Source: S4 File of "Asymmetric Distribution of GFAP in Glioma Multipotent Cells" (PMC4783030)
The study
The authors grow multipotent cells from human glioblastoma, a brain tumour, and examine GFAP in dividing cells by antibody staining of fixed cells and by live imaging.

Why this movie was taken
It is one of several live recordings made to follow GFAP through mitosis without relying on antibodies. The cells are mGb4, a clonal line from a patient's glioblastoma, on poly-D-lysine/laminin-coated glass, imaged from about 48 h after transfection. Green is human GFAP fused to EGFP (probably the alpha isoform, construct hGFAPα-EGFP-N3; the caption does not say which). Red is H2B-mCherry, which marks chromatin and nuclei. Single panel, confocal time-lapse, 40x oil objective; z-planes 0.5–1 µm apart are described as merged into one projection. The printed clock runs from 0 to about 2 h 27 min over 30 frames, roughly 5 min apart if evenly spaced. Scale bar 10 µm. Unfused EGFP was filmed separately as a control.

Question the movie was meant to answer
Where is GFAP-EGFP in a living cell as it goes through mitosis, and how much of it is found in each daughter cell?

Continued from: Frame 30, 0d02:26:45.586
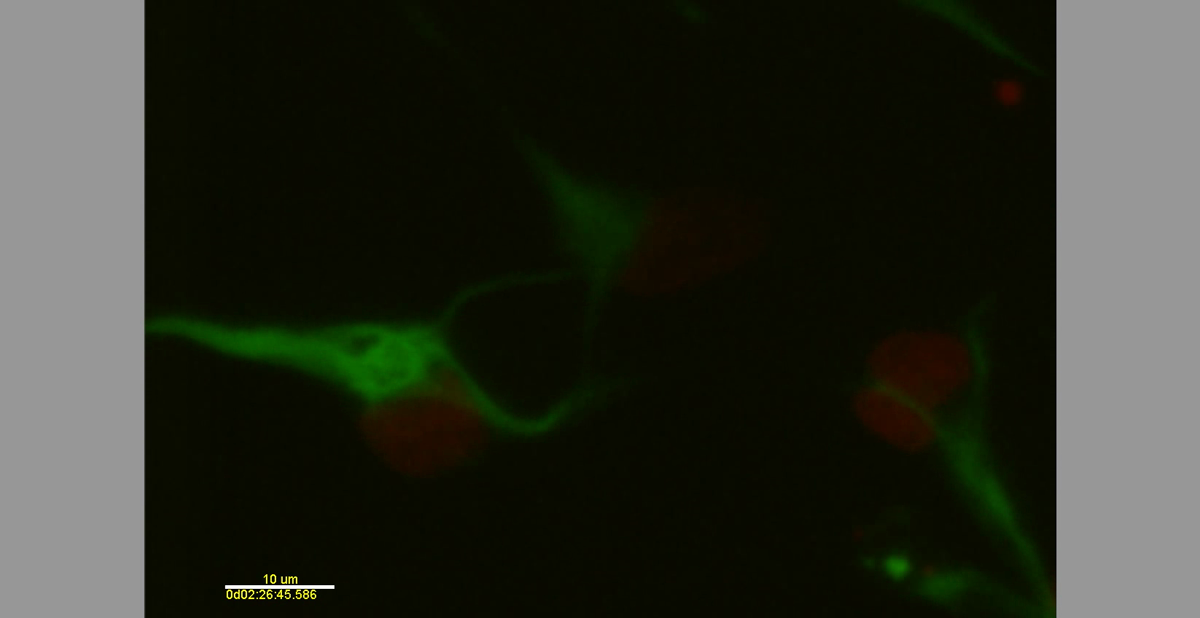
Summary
GFAP filaments support the cytoplasm, and a dividing cell must loosen, cut or partition them. At 0 min this rounded glioblastoma cell, probably at metaphase or anaphase onset, already held most of its GFAP-EGFP in a crescent at one spindle pole. By about 5 min the H2B-marked chromatin had separated, and by 10 min cleavage had left roughly 70% of the GFAP signal in one daughter. Both nuclei were rebuilding by 25 min. From 25–40 min both daughters respread and extended processes. By 60–80 min their GFAP formed aligned bundles, so the smaller share could also build a network. Falling mitotic phosphorylation probably allowed reassembly, with motors and cell spreading moving filaments outward, but none of these was tested. From about 85 min the GFAP-rich daughter moved its nucleus some 16 µm toward its leading process, past bundles that trailed behind, and was slowing at the end. The poor daughter concentrated GFAP into one of its two processes. The unequal share persisted to 147 min.

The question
The movie largely answers the question for this cell. It clearly shows GFAP-EGFP polarised in the mitotic cell (0 min) and split unequally as the cell divides (5–10 min), while H2B divides about evenly. The rich daughter keeps roughly 70–75% of the displayed signal from 5 min to about 2 h, and is still clearly brighter at 147 min. Around 60–80 min the regions next to the two nuclei look more alike, because the rich daughter's GFAP has moved into its process. Neither daughter lacks GFAP. The share is approximate: it comes from display intensity, a dim neighbour overlaps the rich daughter, and processes leave the field. The movie cannot resolve whether the mitotic crescent is filaments, aggregates or soluble protein. Its persistence argues against freely diffusing protein, and in the separate control movie unfused EGFP fills the dividing cell and splits about evenly. Sibling recordings of GFAP-EGFP show both unequal and roughly equal divisions, so asymmetry is not universal; one division of an overexpressed fusion cannot establish its frequency or how native GFAP behaves.

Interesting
1. GFAP lies at one spindle pole before division. In a sibling recording a similar GFAP mass sits on one side of the metaphase plate for nearly 40 min before anaphase, so a stable polarity is possible, but another divides GFAP about evenly. The position is clear; the cause is a guess. Test: film from interphase with a centrosome marker across many divisions, and randomise spindle orientation.

2. In both daughters a GFAP strand crosses the nucleus along the old division axis (from about 25–40 min, sharp by 81 min). Only the poor daughter's strand lies in a real cleft where H2B dims; the rich daughter's crosses a nearly smooth nucleus. Filaments trapped as nuclei re-formed could shape a nucleus, or merely occupy an existing cleft. In other cells, thick bundles of a tailless vimentin mutant lie in deep nuclear invaginations (PMC6744490). I am fairly sure of the arrangement, not of cause. Test: label the nuclear envelope and centrosomes in 3D, and repeat in GFAP-knockout cells.

3. The rich daughter's nucleus slides past its GFAP bundles, and a small lobe is left as a tapered projection between mesh and tail (121–147 min). The bundles may resist, squeeze or guide the nucleus. Confidence in the movement is high and in any mechanical role low, because rotation could mimic the change in shape. Test: laser-cut bundles, or inhibit myosin II or dynein, while tracking nuclear shape and movement.

